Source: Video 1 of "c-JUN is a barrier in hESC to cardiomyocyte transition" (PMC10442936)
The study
The authors turn human embryonic stem cells (hESC) into cardiomyocytes in a flat culture, using small molecules that modulate WNT signalling (CHIR99021 on day 0, IWP2 on day 3, then insulin and vitamin C from day 7). They ask what the transcription factor c-JUN does in this process, comparing unmodified cells with cells whose c-JUN gene was deleted by CRISPR/Cas9.

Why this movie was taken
It is part of the basic description of the differentiation method and also serves as the wild-type reference for a matching c-JUN knockout movie. It shows a living culture from wild-type hESC at day 15 of the protocol, with c-JUN intact. It is a single panel that appears to be ordinary transmitted light. No fluorescent marker is described, so the blue-grey and brownish tones should not be read as reporters. No clock, scale bar or label is seen in the frames supplied; the frame interval, total duration and magnification are not stated.

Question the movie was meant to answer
What does the wild-type culture look like at day 15, and what, if anything, do the living cells do over the recording?

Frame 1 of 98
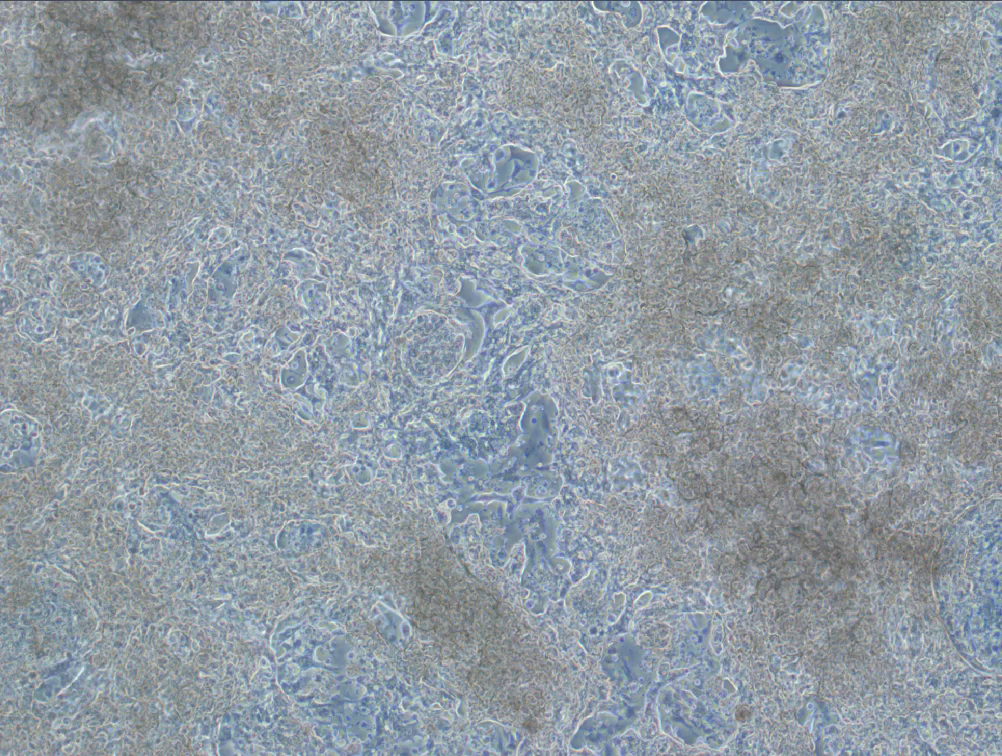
By day 15 this wild-type culture has built a crowded, uneven tissue. Dense, probably multilayered patches of small, tightly packed cells merge into one another, separated by thinner areas where broad, flat cells lie in smooth-edged islands and gaps. The contrast comes from thickness and refractive index, so the darker patches mean more cell material in the light path. It cannot identify cell type; the dense patches are probably rich in cardiomyocytes and the flat cells are probably non-myocytes.

The protocol follows embryonic logic. CHIR99021 inhibits GSK3, stabilising β-catenin and pushing pluripotent cells toward mesoderm; IWP2 then blocks Porcupine, and so WNT secretion, letting cardiac progenitors form. In comparable cultures, beating usually starts between about days 8 and 12. Spontaneous action potentials admit calcium, the sarcoplasmic reticulum releases more, calcium binding to troponin lets myosin pull on actin, and gap junctions spread the excitation so that connected cells shorten together.

c-JUN, an AP-1 transcription factor, is intact here, so this culture sets the reference for the knockout. A single frame cannot show whether the tissue contracts. The test is whether the dense patches shorten and relax repeatedly, tugging on the flat cells around them.

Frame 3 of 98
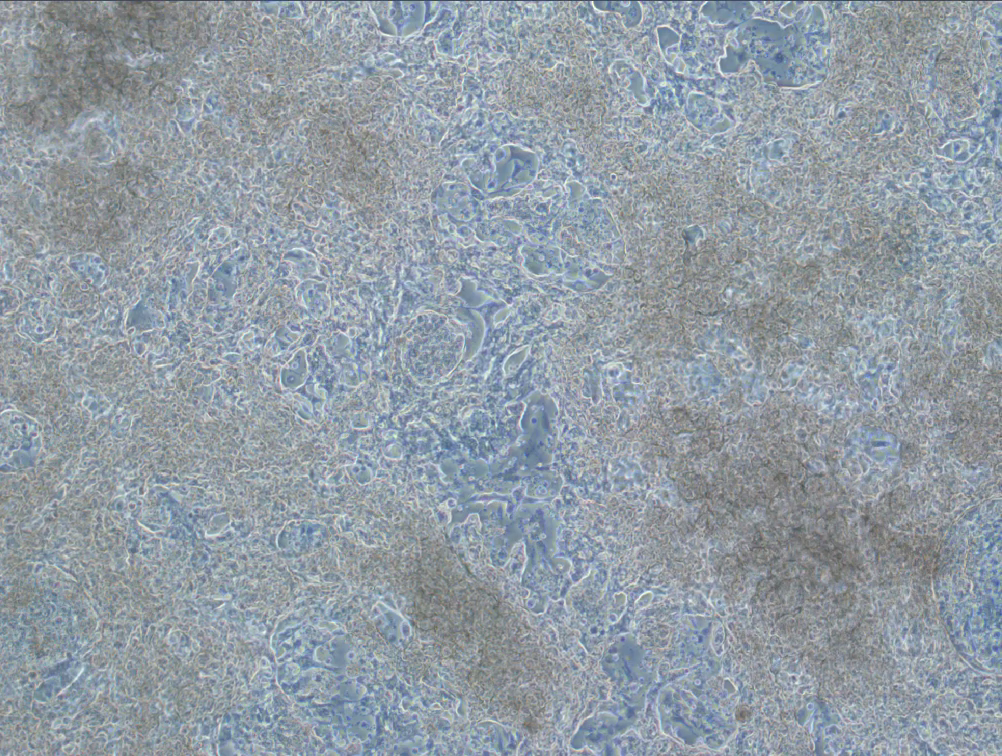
The dense tissue beside the large round-edged area contracts. Its outer part, along the edge of the round area, loses nearly 2% of its area by the current frame, most of it in a single frame step, and drags the main patch, the dense arm and the thin window toward it by a fraction of a cell width. The flat-cell islands in the middle of the culture stay in place, so the dish or stage has not moved.

Tissue on the far side of the culture, beyond the islands, does the opposite at the same time: it widens by about 1%. It was therefore probably already shortened when the recording began and is now letting go. Migration or growth would not shift whole patches this fast.

If these are cardiomyocytes, sarcomeres near the round area would be shortening and passing tension through adherens junctions to their neighbours, which explains why the window moves although it lies outside the shortening zone. One pull is not yet a beat; return to the first shape, and repetition, would make it one.

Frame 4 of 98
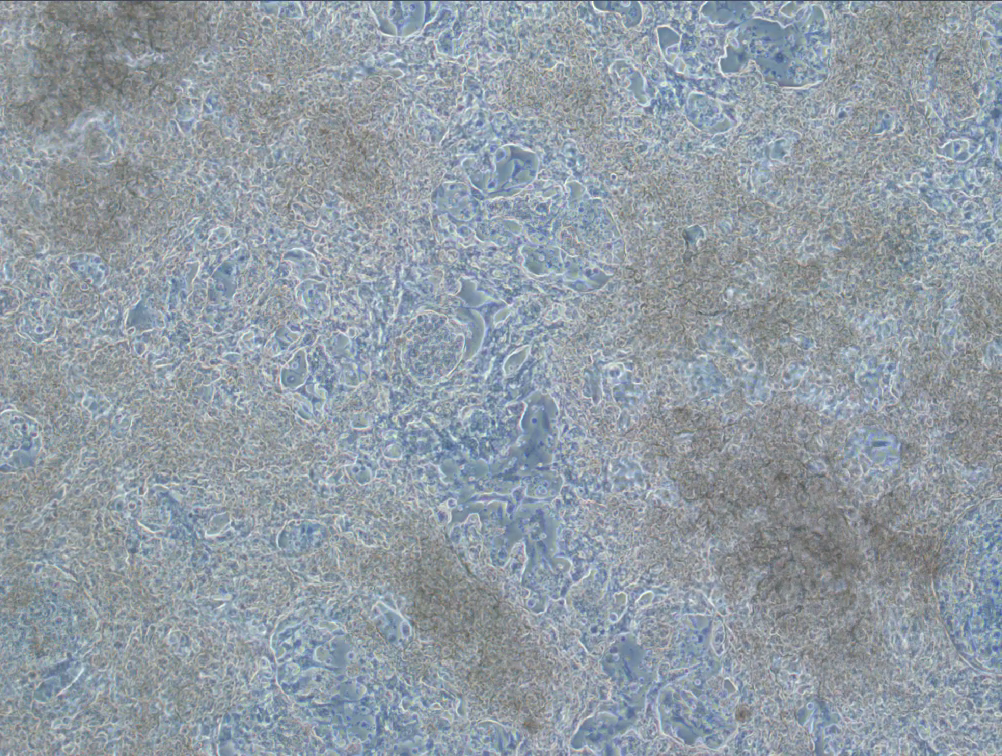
The contraction is being handed from one part of the tissue to the next. The outer zone beside the large round-edged area has begun to lengthen again, so the arm slides most of the way back, but the main patch between it and the thin window now shortens by about 2% of its area. The window is therefore pulled further, not released. The dense tissue on the far side of the culture keeps widening, and the central islands hold their places.

The movement is thus not confined to one patch, and different parts are in different phases at the same moment. If these are cardiomyocytes, the outer zone would already be clearing calcium, with SERCA refilling the sarcoplasmic reticulum and the sodium–calcium exchanger exporting the rest, while cross-bridges still cycle in the main patch.

A wave of excitation passing through gap junctions would give such an order. Separate pacemaking groups, or passive stretch by neighbours, could also contribute. A second cycle is needed to show rhythm.

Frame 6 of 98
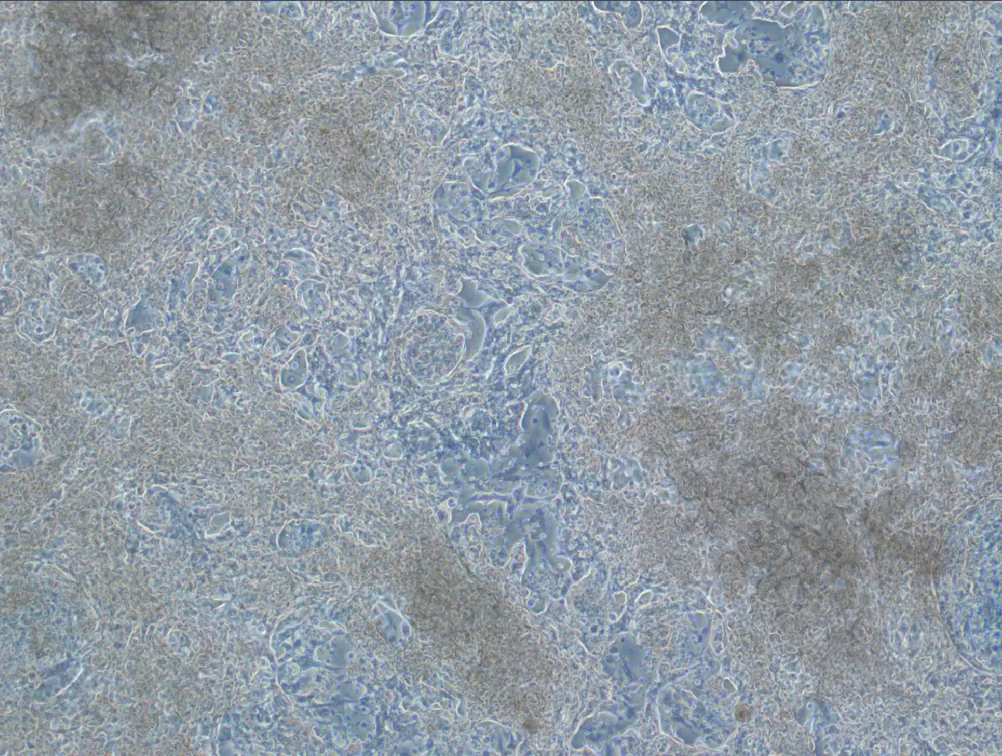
The neighbouring dense patch, across the thinner strip, has now contracted. It loses about 2% of its area, while the tissue beside the large round-edged area has largely lengthened again in its outer part. The thin window lies between the two, so it swings back past its starting place, first drawn toward the outer zone and now toward the neighbour. The far-side tissue has finished widening, and the central islands stay put.

The neighbour follows the outer zone by about two frames. If both are cardiomyocyte-rich, slow conduction through connexin-43 gap junctions in an immature, uneven tissue would explain the delay; two pacemaking groups entrained to each other would look similar. In stem-cell-derived cardiomyocyte sheets, contraction can start at several sites even when excitation spreads in one direction (PMC7511828), so the order of shortening need not be the order of excitation.

The window is a poor gauge of any one patch, since it is tugged from both sides. The cycle becomes a beat if the same sequence starts again.

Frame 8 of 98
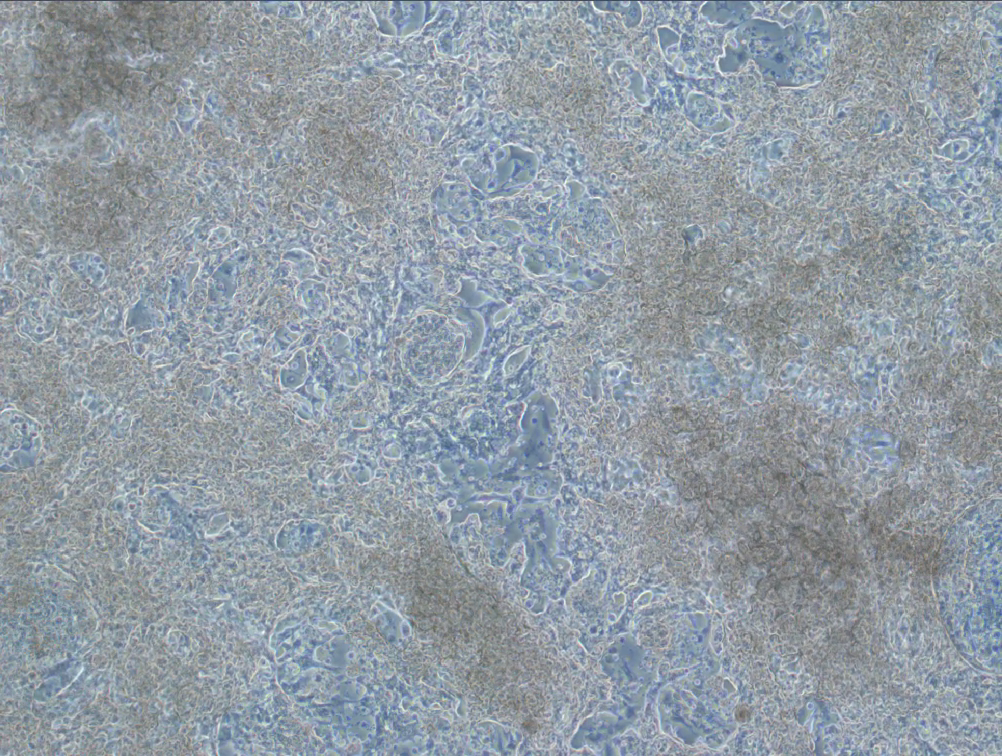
The dense tissue on the far side of the culture, beyond the central islands, now contracts and opens a new cycle. It loses 1–2% of its area within about two frames and nearly regains the tight shape it had when the recording began. The neighbouring patch across the thinner strip is still lengthening, and the thin window beside the round-edged area is almost still, because the tissue around it is between pulls.

The culture is therefore back close to its starting state after about seven frames. This is the strongest evidence so far for a beat: separate patches shorten and recover in sequence, and the first to be seen tight is tight again. Growth, migration or a drifting focus would not retrace its steps.

If these cells are cardiomyocytes, the far-side tissue has just fired an action potential and released calcium, while the tissue near the window is in its resting interval, with calcium low and pacemaker currents or an incoming wave bringing it toward threshold.

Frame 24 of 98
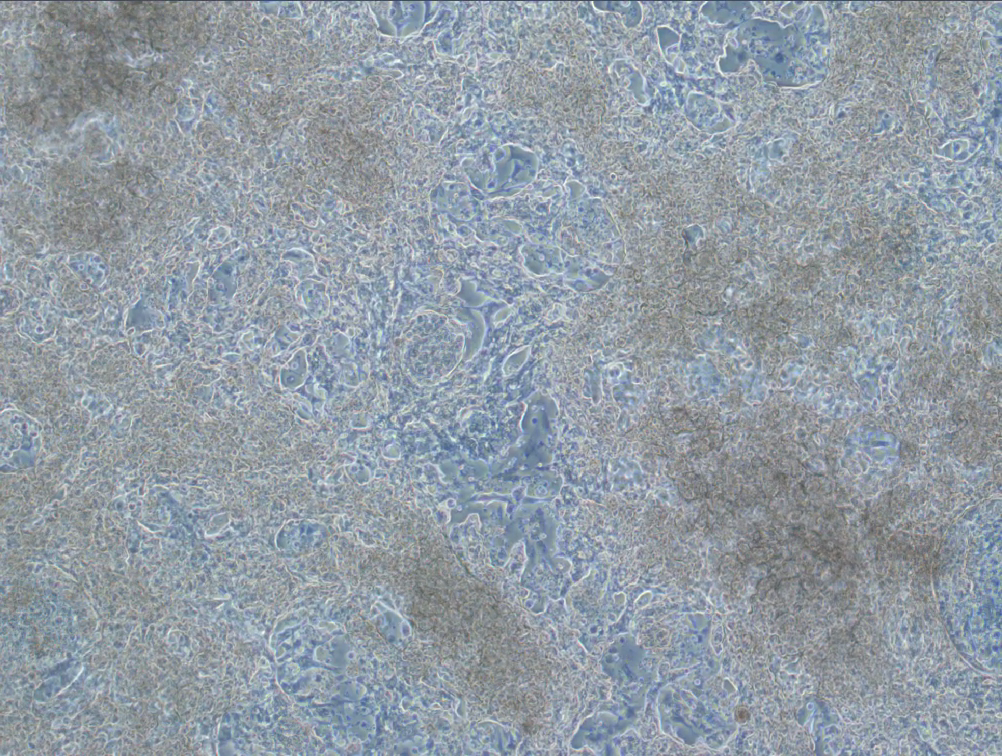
The culture is beating regularly. The dense tissue beside the round-edged area contracts twice more, about eight frames apart, and in each cycle the far-side tissue shortens a frame or two before it and the neighbouring patch across the thinner strip a frame or two after it. At the current frame the far side is again short, while the thin window is close to its middle position, just before its own tissue pulls.

Each patch loses only about 2% of its area and then regains it, and the flat-cell islands show no net displacement, so growth and migration cannot explain the movement. Patches that keep the same order from beat to beat are probably coupled, by conduction through gap junctions or by mutual entrainment of pacemaking cells.

If these are cardiomyocytes, each calcium transient would tension the sheet and then let it recoil. The small shortening may reflect immature sarcomeres, or cells held almost isometrically by the dish and their neighbours, so little visible shortening need not mean little force.

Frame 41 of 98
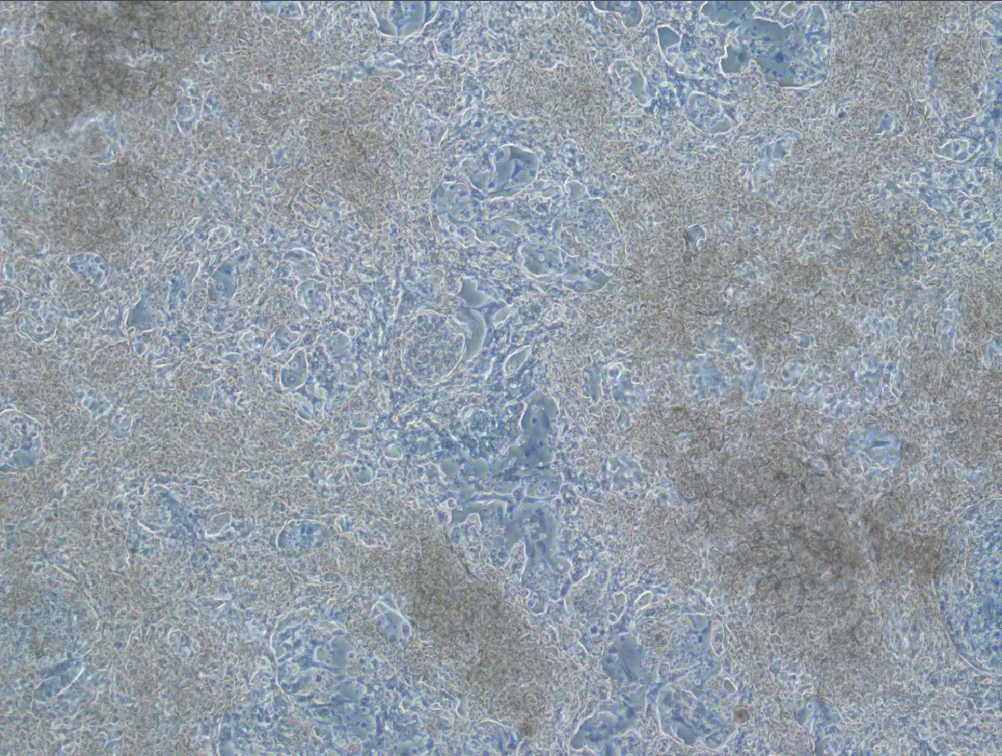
The tissue keeps beating at a steady rhythm, one cycle about every seven frames, with no long pause. In the current frame the contraction is passing from the dense tissue beside the round-edged area, which has begun to lengthen, to the neighbouring patch across the thinner strip, which is starting to shorten. The thin window, pulled between them, is near its furthest excursion. The far-side tissue is already recovering, and the central islands stay put.

Within a beat, each patch shortens in one or two frames and takes about twice as long or more to lengthen. A quick pull and slower release would suit calcium release triggered by an action potential, followed by slower uptake through SERCA and export through the sodium–calcium exchanger; passive recoil of thick tissue could also set the slower phase.

The far side, the outer zone and the neighbour all beat once per cycle in a repeated order. They therefore probably share one driving rhythm, with delays in conduction between them, although independent pacemakers locked together remain possible. Steady focus drift would not recur like this.

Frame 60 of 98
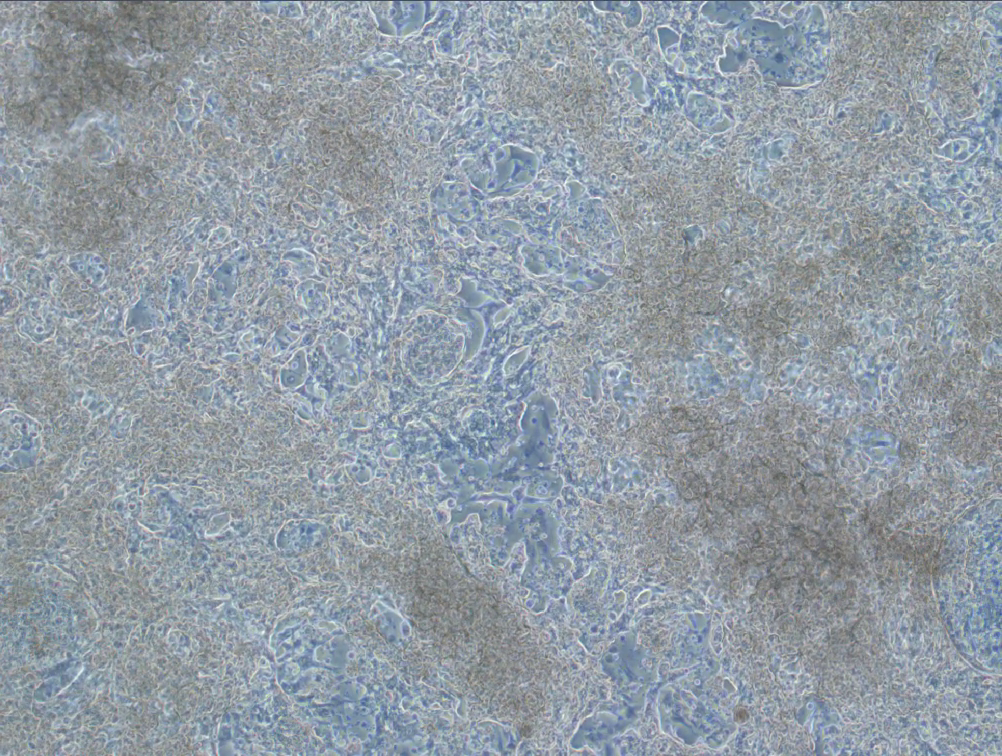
Part of the far-side dense tissue skips a beat while the rest of the culture keeps time. About midway through this interval the upper patches on that side, next to the central islands, stay long through one whole cycle and contract again only after about 14 frames, twice the usual wait. The lower far-side tissue, the tissue beside the round-edged area and the neighbouring patch all contract on schedule. By the current frame the skipped patches are shortening again with the lower far side, and the thin window is near rest, just before its own pull.

A missed beat of almost exactly two cycles suggests that the patch follows the same rhythm as the rest but once failed to be excited. Slow or blocked conduction through a narrow or poorly coupled bridge, or cells still refractory, could do this. In rat cardiac monolayers, non-conducting cells slow the wave and can block it locally (PMC6438583), and flat cells may do the same here. Failed calcium release without electrical failure is an alternative.

Cell arrangement is unchanged, with no tear or detachment.

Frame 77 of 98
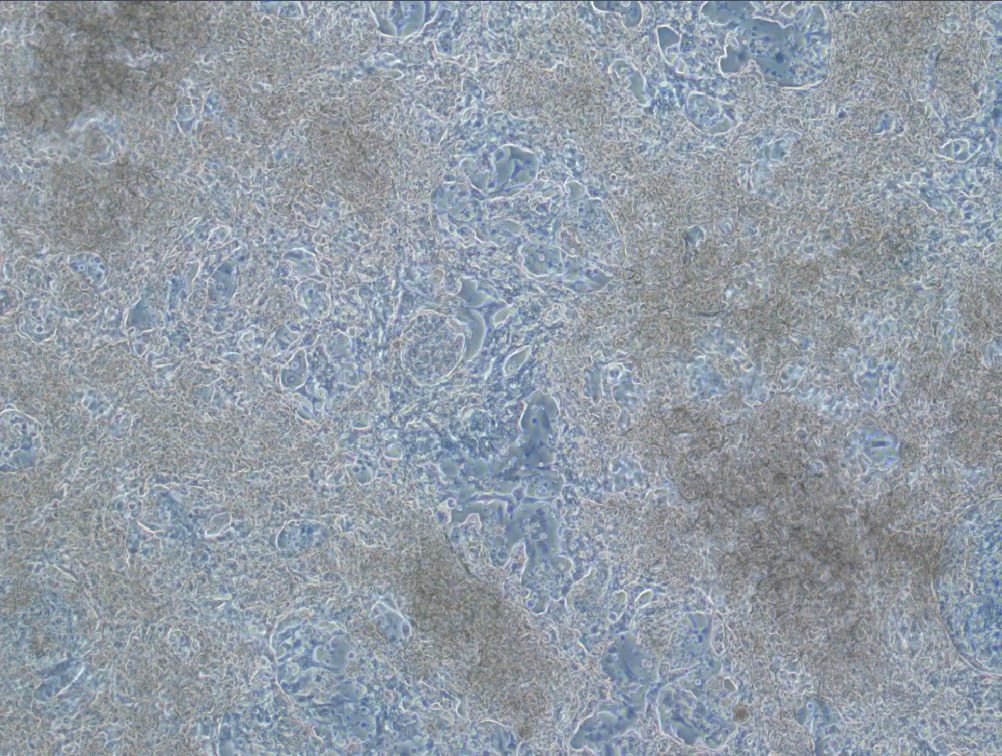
All the patches beat once per cycle again, including the far-side tissue that had missed a beat, so that failure was brief. The current frame is within a contraction: the far side is short, the tissue beside the round-edged area is shortened in its outer part and now shortening in its main part, and the thin window is pulled toward the outer zone. The rounded outline and slit of the window are therefore not a reliable sign of rest.

The neighbouring patch, across the thinner strip, is stretched slightly at this moment and has not yet contracted. It regularly follows the outer zone by about two frames, a quarter of a cycle, so the two patches really are out of phase. Conduction delay across the thinner strip would explain this, as would two coupled pacemaking groups.

Repeated stretch by a neighbour that fires first also loads each patch before it shortens. Full recovery in every cycle suggests that cells clear the calcium that each beat admits and releases. The flat-cell islands show no net movement or new gaps.

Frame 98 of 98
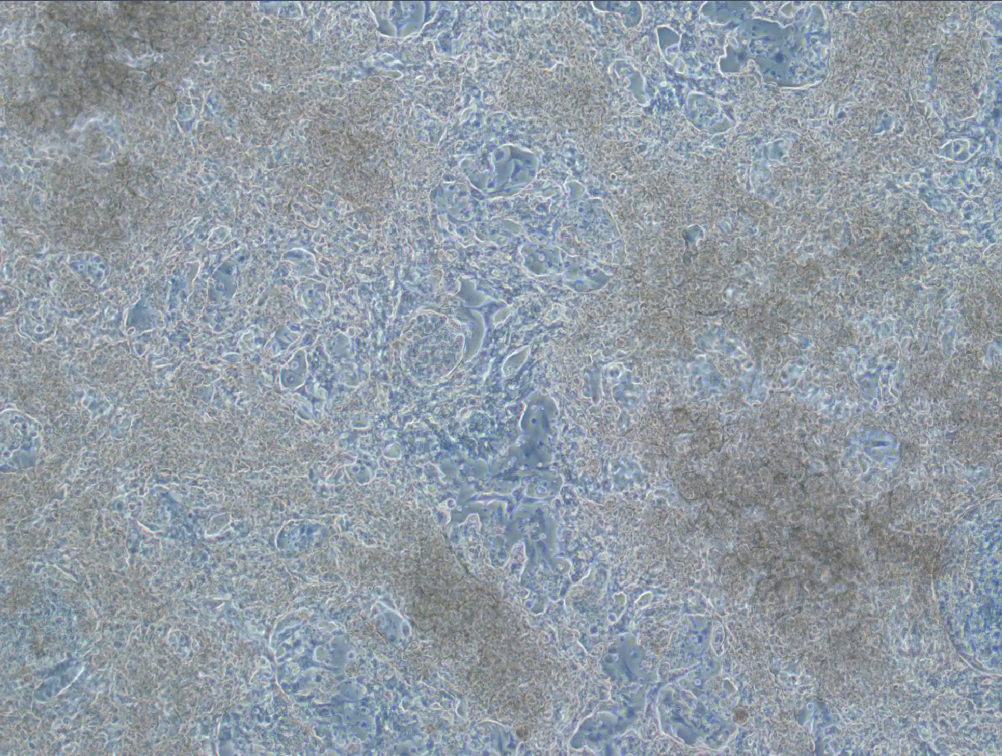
The recording ends in the middle of another beat. The far-side tissue and the outer part of the dense tissue beside the round-edged area have just shortened by about 2%, the arm and thin window are being pulled outward, and the neighbouring patch across the thinner strip has not yet contracted. The rhythm in this interval is the same as before, about one beat every seven frames, with the same order of patches.

Every patch has returned to its own resting shape between beats, so no lasting shortening has built up and the cells keep their arrangement. Contraction again occupies one or two frames and recovery several, consistent with slower calcium clearance or slow elastic recoil.

Recurrence without any stimulus described favours spontaneous pacemaking, probably by automatic, immature cardiomyocytes, with the rest following through gap junctions. The flat islands barely move, perhaps because they are anchored and not contractile. The c-JUN-intact reference is therefore a beating, structurally stable tissue whose parts contract in sequence; only the knockout comparison can test c-JUN's role.

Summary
The day-15 wild-type culture beats spontaneously across most of the field, about once every 7.4 frames, from start to finish. Probably cardiomyocyte-rich patches shorten by about 2% of their area in one or two frames and recover over several. Action potentials would raise calcium, sarcomeres would shorten, junctions would pass the pull to neighbours, and calcium removal would allow recoil. Flat-cell islands stay almost still.

The patches contract in a repeated order. Tissue on the far side of the central islands shortens first in the sequence as seen here, the outer tissue beside the large round-edged area follows by one to two frames, and the neighbouring patch across the thinner strip about two frames later. At frames 1 and 8 the far side is short; at frames 3–4 the contraction crosses the tissue near the round area; by frame 6 the neighbour has contracted. Around frame 53, the upper far-side patches miss one beat while all others continue, and they rejoin by frame 60. At frame 98 a new beat is under way. Architecture is unchanged, without net migration or tearing.

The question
The movie answers this well: the living cells contract rhythmically and reversibly. Thirteen or so cycles, recurring shapes and still islands rule out migration, growth and stage movement. Thickness does not predict beating: one very dark corner patch barely moves, whereas paler tissue between patches moves strongly.

Cell identity, beats per minute and force remain unresolved, because there is no marker, clock or scale bar. The matched c-JUN-knockout movie also beats, about every 12 frames, with larger movement over nearly the whole field, so c-JUN is not strictly required for beating at day 15. Other wild-type movies from the paper repeat at roughly 10 and 3 frames, so even at equal frame rates, which is not known, this spread would prevent a rate comparison from single movies. In mouse embryoid bodies, c-Jun loss led to earlier and more frequent beating (PMC10729424); one movie of each kind cannot test that here.

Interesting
1. Different patches contract out of phase but keep their order, with delays that vary by about a frame. Slow conduction through an uneven tissue, or coupled pacemakers, could do this. I am confident of the lag and not of the leader, because in a repeating cycle first and last are ambiguous, and mechanical order need not follow electrical order (PMC7511828). Voltage mapping with fast, time-stamped video would separate these.

2. One region skipped a single beat and then contracted after almost exactly two cycles. Conduction block into that region is my best guess; failed calcium release is an alternative. I am confident of the skip, less so of its cause. Simultaneous voltage and calcium dyes, with staining for connexin-43, troponin T and vimentin along its border, would test it.

3. Contraction is consistently quicker than recovery, which suggests slow calcium clearance in immature cells. Confidence is moderate for the asymmetry and low for its cause at seven frames per beat. High-speed imaging with calcium recording, before and after SERCA inhibition, would test it; passive tissue recoil is an alternative.

